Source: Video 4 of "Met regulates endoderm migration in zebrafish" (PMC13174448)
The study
The authors film endodermal cells in living zebrafish embryos during gastrulation, track them, and test whether the receptor tyrosine kinase Met and its known ligand Hgf (genes hgfa and hgfb) play a part in how these cells migrate.

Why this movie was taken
It examines embryos from an intercross of hgfa fh528 carriers. The fh528 allele is a 79-bp deletion in exon 6 that introduces a premature stop codon. Embryos are wild-type (+/+), heterozygous (+/−) or homozygous (−/−). The opening card reads "hgfa fh528 +/+ wild-type"; the other genotypes probably follow one after another behind similar cards. (The caption writes "met fh528" in places, apparently an error.) Endodermal cells carry Tg(sox17:GFP), shown in greyscale; this transgene also labels dorsal forerunner cells. Spinning-disk confocal, maximum projections, one stack every 5 min at 28.5°C, starting at 8.5 hours post-fertilization for about 1.5 h. Lateral view, dorsal to the right. Clock in minutes, top left; no scale bar seen in the two frames checked.

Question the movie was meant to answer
How do endodermal cells move over this period in each hgfa genotype, and do the genotypes differ or look alike?

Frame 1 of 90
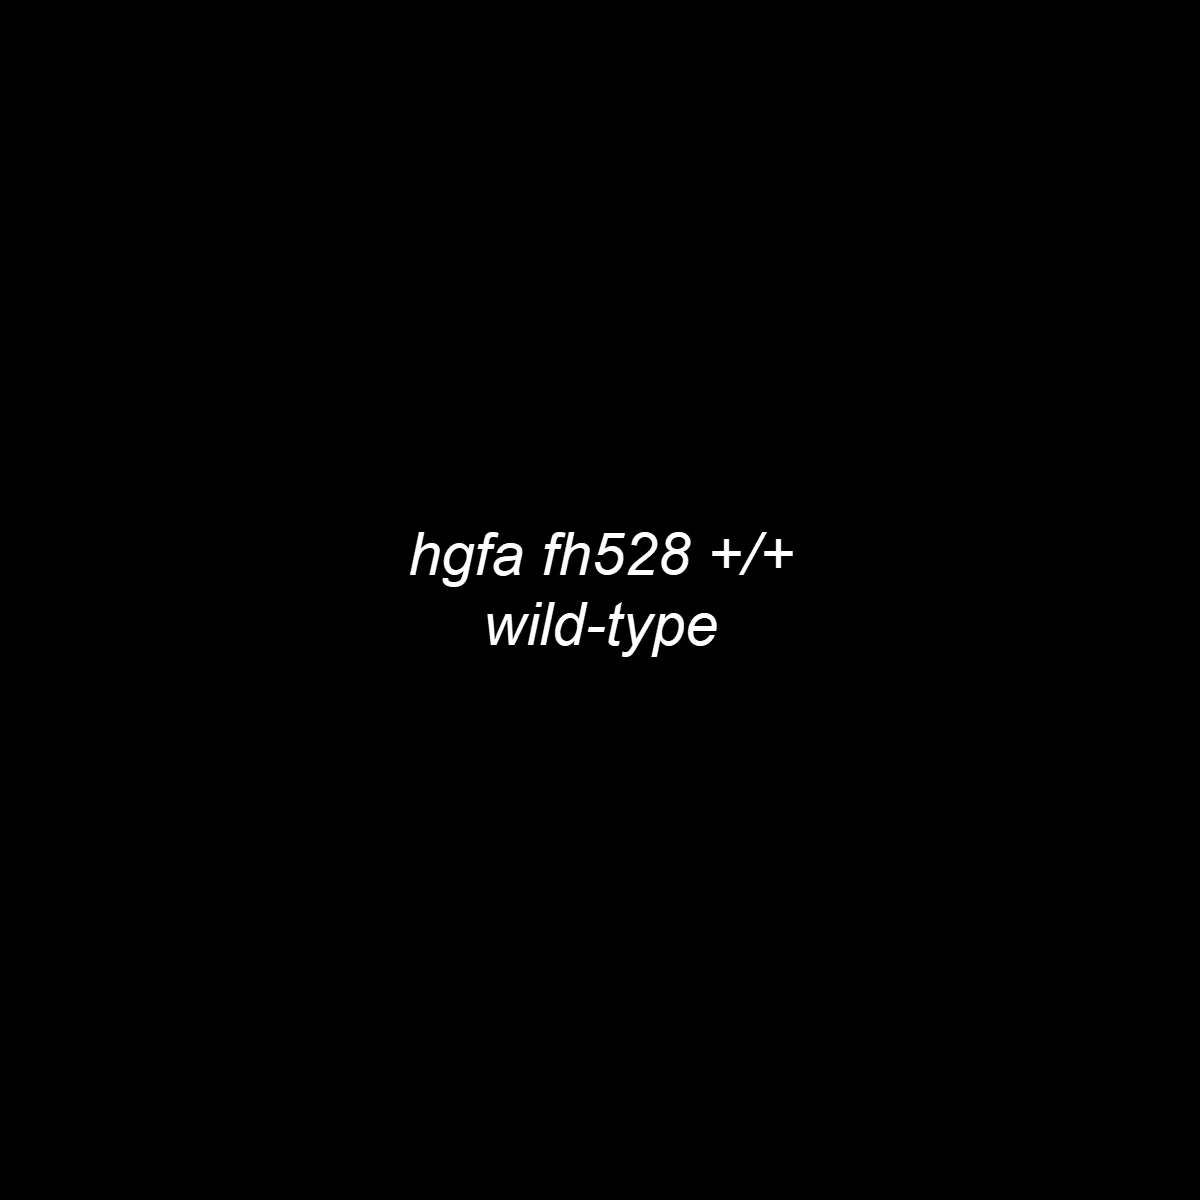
The system is the endoderm of a zebrafish embryo late in gastrulation, the scattered cells that will build the gut lining, liver, pancreas and pharyngeal pouches. From other work, Nodal signalling specifies these cells near the blastoderm margin through Sox32, which turns on sox17. They move inward and crawl as flat single cells between the yolk and the mesoderm. Early on they disperse in a Rac1-dependent, nearly random walk; later their movement becomes more directed and they converge dorsally, with Cxcl12–Cxcr4a signalling helping to keep them coordinated with the mesoderm. Filming from 8.5 hours should cover this later phase. The sox17:GFP reporter marks the endoderm and also the dorsal forerunner cells, which lead the dorsal margin and later form Kupffer's vesicle.

The experiment asks whether Hgfa, a ligand for Met, contributes to this migration. In other cells, Hgf-activated Met promotes protrusion and motility through PI3K, MAPK and Rac. A premature stop in hgfa should reduce that input, although hgfb, or maternal transcript from heterozygous mothers, could mask a loss.

No embryo is shown yet: the card announces a +/+ sibling, whose cells will set the baseline. The state of its endoderm cannot be judged here.

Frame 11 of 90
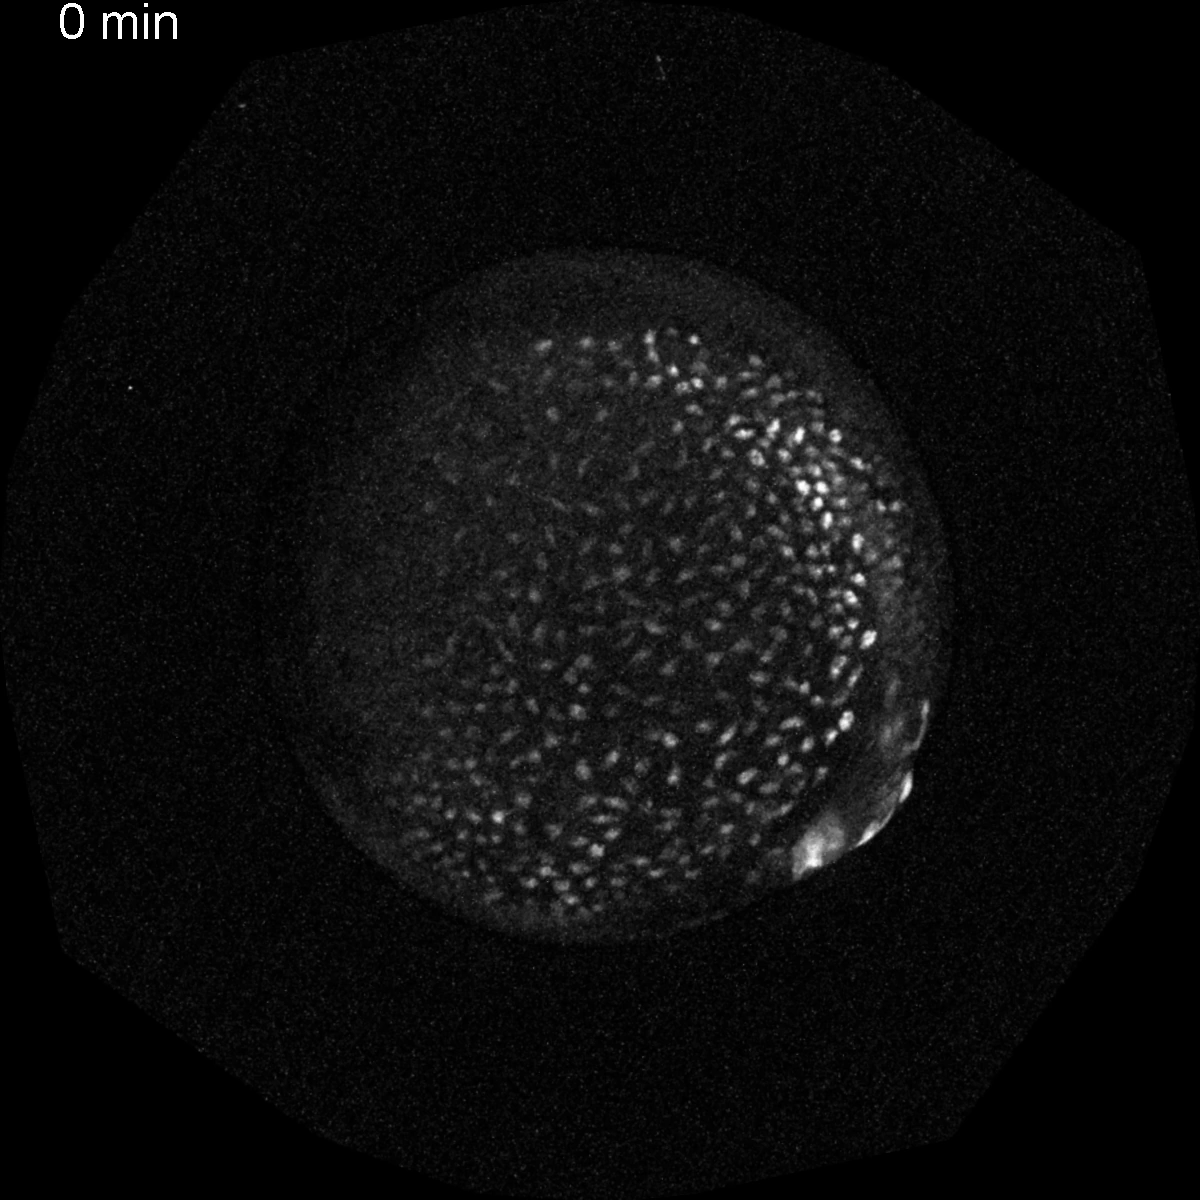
In this wild-type sibling at 0 min, the endoderm is already internalised and spread as separate cells over the yolk. Hundreds of sox17:GFP cells lie with gaps between them across the flank, while the animal cap is still empty of them. The population is graded: sparse, dim and often elongated laterally, but crowded, bright and more compact in a band beside the dorsal midline. That band probably reflects dorsal convergence already under way, although more endoderm arising dorsally, where Nodal is strong, could also contribute, and the curved edge exaggerates crowding in projection. The cells largely leave a strip at the midline itself, probably where axial mesoderm lies.

Cells also crowd near the margin, perhaps because they have dispersed less since moving inward. At the dorsal margin, the very bright cluster is the dorsal forerunner cells, set apart from the migrating endoderm. This is one time point, so speed and direction are still unknown.

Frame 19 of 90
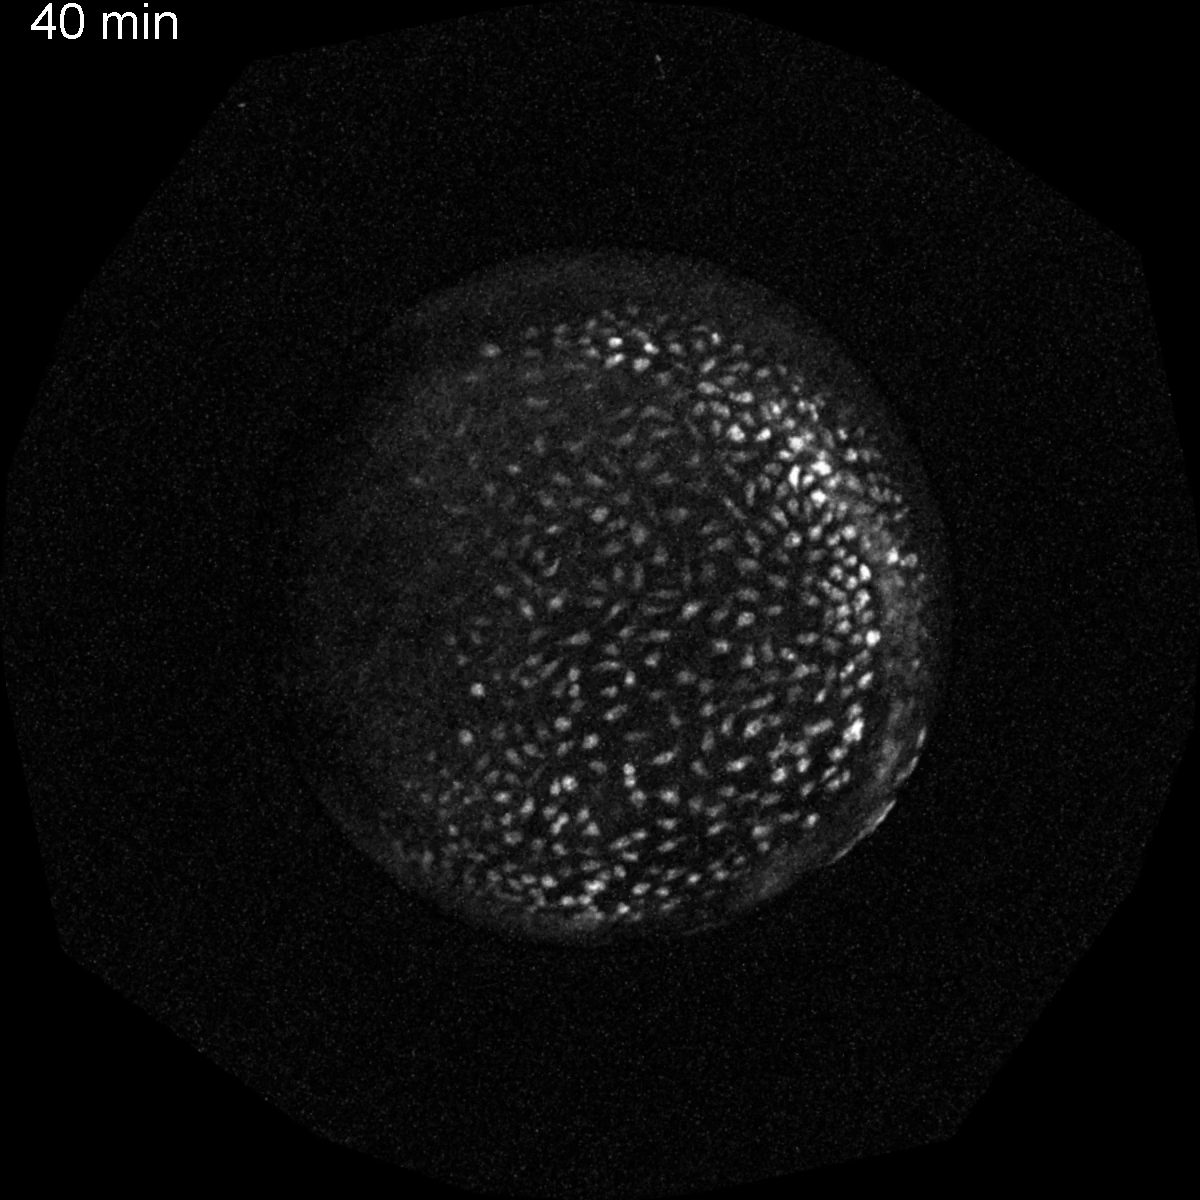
The wild-type endoderm is converging dorsally, slowly at first: over 40 min the ventrolateral flank loses cells while the band beside the midline becomes denser. This supports my earlier guess that migration helps build the band. Mid-flank and posterior cells, many elongated toward dorsal, move that way while staying separate, the trailing ones at roughly 1 µm/min if the embryo is 0.7 mm across. Cells near the margin also move dorsally at about 1 µm/min. The band's inner edge scarcely advances, so arriving cells pack behind it; axial mesoderm may limit their progress, though the curved edge hides some movement there. Anterior cells beside the midline instead stream anteriorly along it, so the layer lengthens as it narrows.

Proliferation adds cells as they travel. Scattered lateral cells round up and brighten for about 5–10 min, then become close pairs, as expected for mitosis. Reporter signal also rises broadly, probably from GFP accumulation.

The dorsal forerunner cluster dims within 10 min and its residual glow shifts vegetally, leaving a thin bright rim; the margin probably carries it out of view by epiboly, so dimming need not mean lost sox17 expression.

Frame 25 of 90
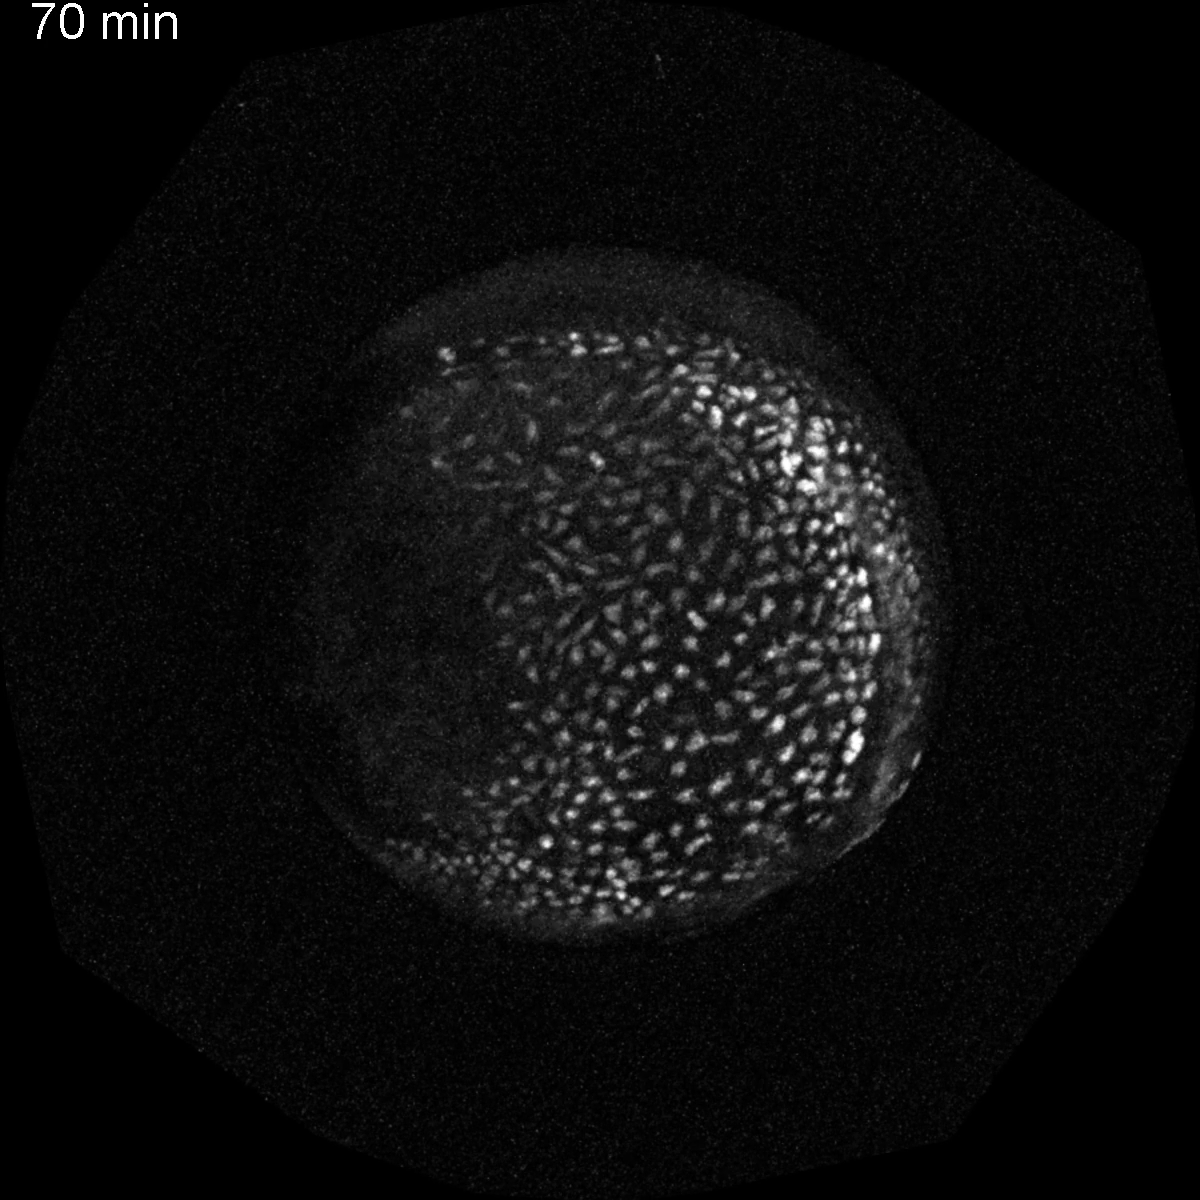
The wild-type endoderm keeps converging, and its ventral boundary now shows it: over these 30 min the mid-flank edge retreats dorsally, leaving a broad cell-free area. Convergence varies along the axis. Anterior cells extend ventrally into a sharp row, which probably marks cells on the yolk seen edge-on. The visible front gains little toward the animal pole, yet cells behind it still stream anteriorly at roughly 0.5 µm/min. Near the margin, cells still reach far ventrally although each moves dorsally at about 1 µm/min; probably others come into view around the flank's curve and keep the ventral limit in place.

Cells still travel with gaps between them, many elongated toward dorsal, so this looks like shared direction rather than a cohesive sheet. Beside the midline, cells line up along a sharper inner edge that holds its position, some stretched along the axis. This supports axial tissue limiting their advance, though a fading attractant gradient could also stop them.

Division continues: isolated flank cells round up, then appear as close pairs within about 5 min. The forerunner rim shrinks further out of view.

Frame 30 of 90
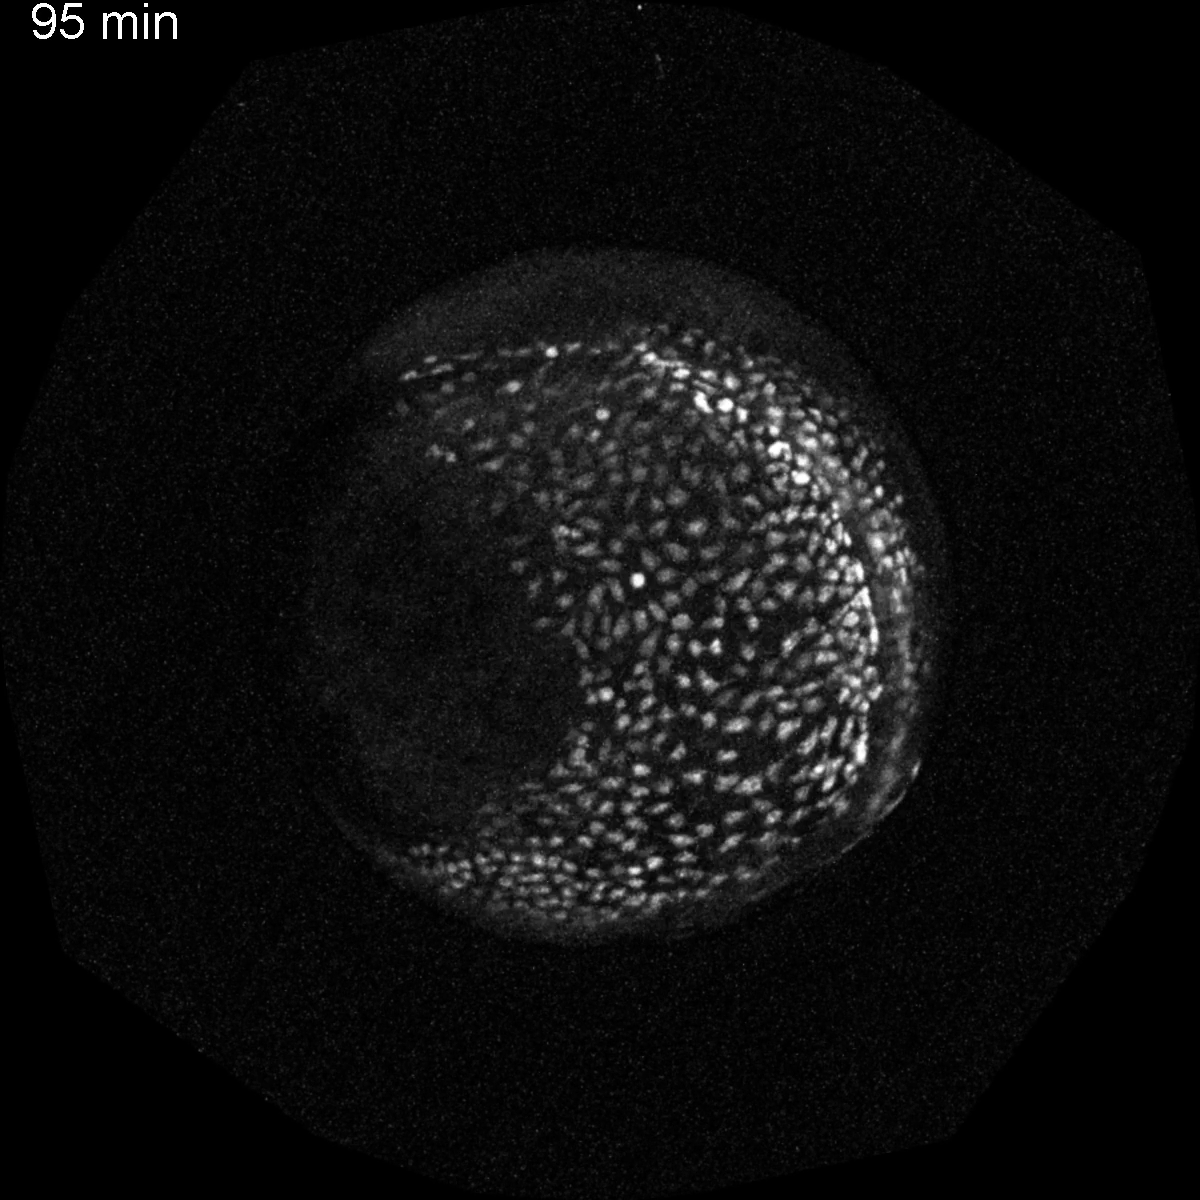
The wild-type endoderm keeps narrowing from its ventral side, now at roughly 10 hpf, near the end of gastrulation. The mid-flank edge retreats steadily towards dorsal, fastest in its more posterior half, while the inner edge beside the midline barely moves. The field is therefore compressed between them. With the same 0.7 mm assumption, this edge retreats at roughly 2.5 µm/min posteriorly and 1.5 µm/min further anteriorly, faster than at the start.

Mid-flank cells now sit about 22 µm apart, against 24 µm at 0 min, and lose much of their shared dorsal alignment, although on average they stay about as elongated as before. Contact with neighbours may be turning them, which the reporter cannot show. Nearer the midline, posterior cells remain elongated, pointing obliquely towards it, and pack into a thinner, more continuous line. Endoderm across the midline also lies close to the bare axial strip, so the two sides flank it without merging.

Anterior-ventral cells thin out. Those near the margin still reach far ventrally, yet individually move dorsally at about 1 µm/min, so they are slower rather than stationary. One flank cell rounds and brightens over the last 5–10 min, probably entering mitosis; its division is not yet visible.

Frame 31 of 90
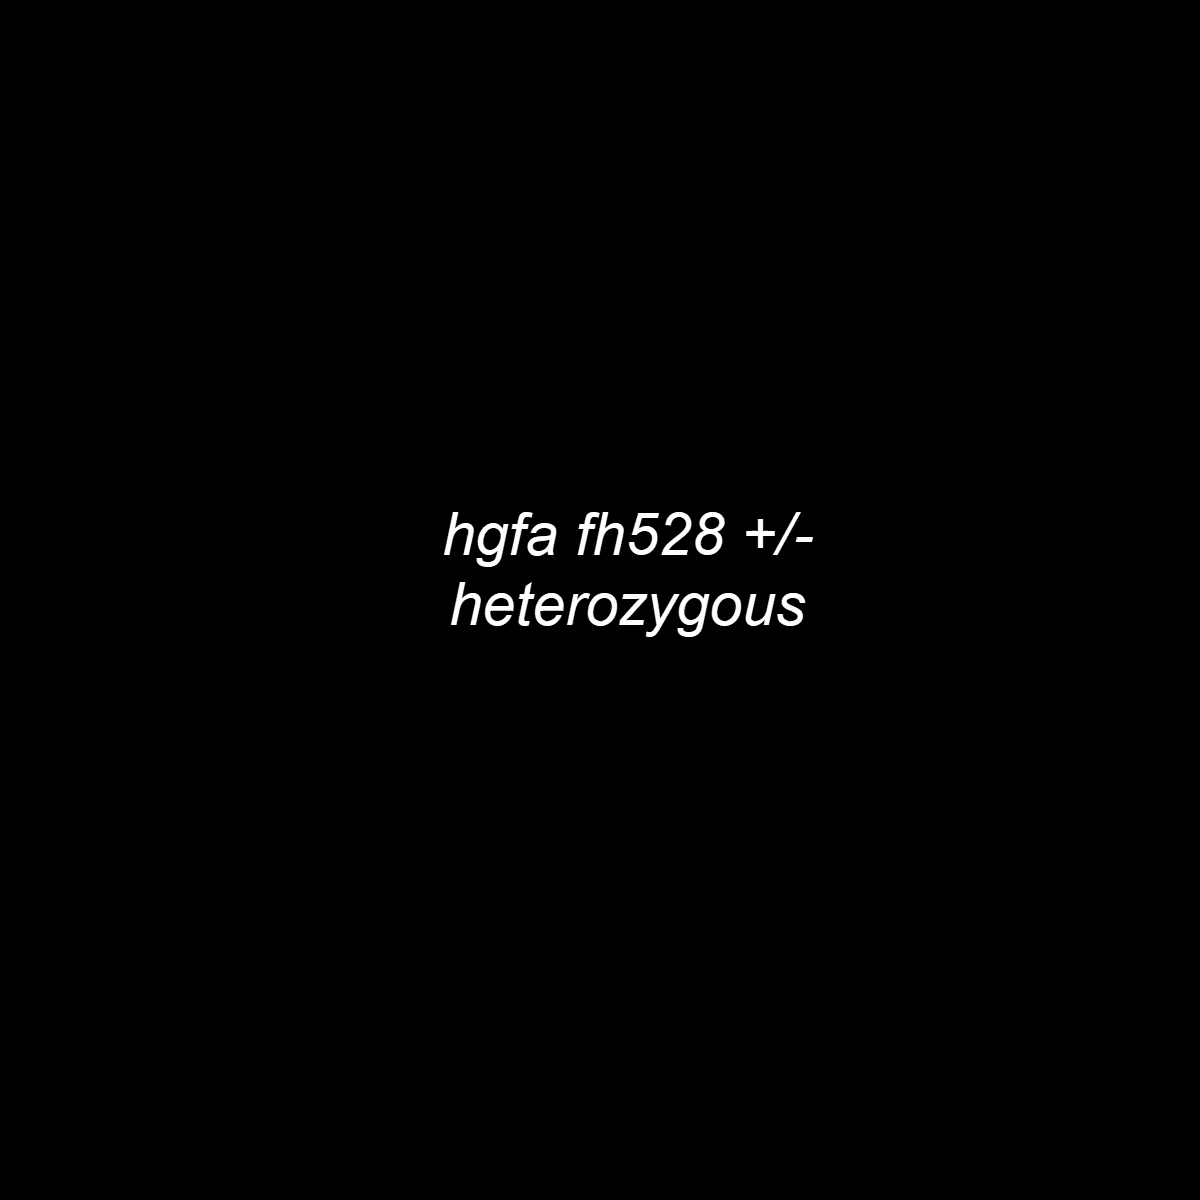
The wild-type sequence ends at 95 min, and a card now introduces a heterozygous hgfa sibling, so no cells are visible and nothing can yet be said about its endoderm. The fate of the rounded wild-type flank cell also stays unresolved.

This new embryo carries one intact hgfa copy. Because Hgf is a secreted ligand, losing one copy would lower the supply to all cells that sense it, rather than disabling particular endodermal cells. Half the dose often suffices, and hgfb may add to it, so migration will probably look close to wild type; a weaker response would suggest that ligand dose is limiting.

The wild-type baseline to compare is separate cells, a ventral edge retreating dorsally, an inner edge held beside the midline, and continued division. With one embryo shown per genotype, small differences could simply reflect staging or mounting angle.

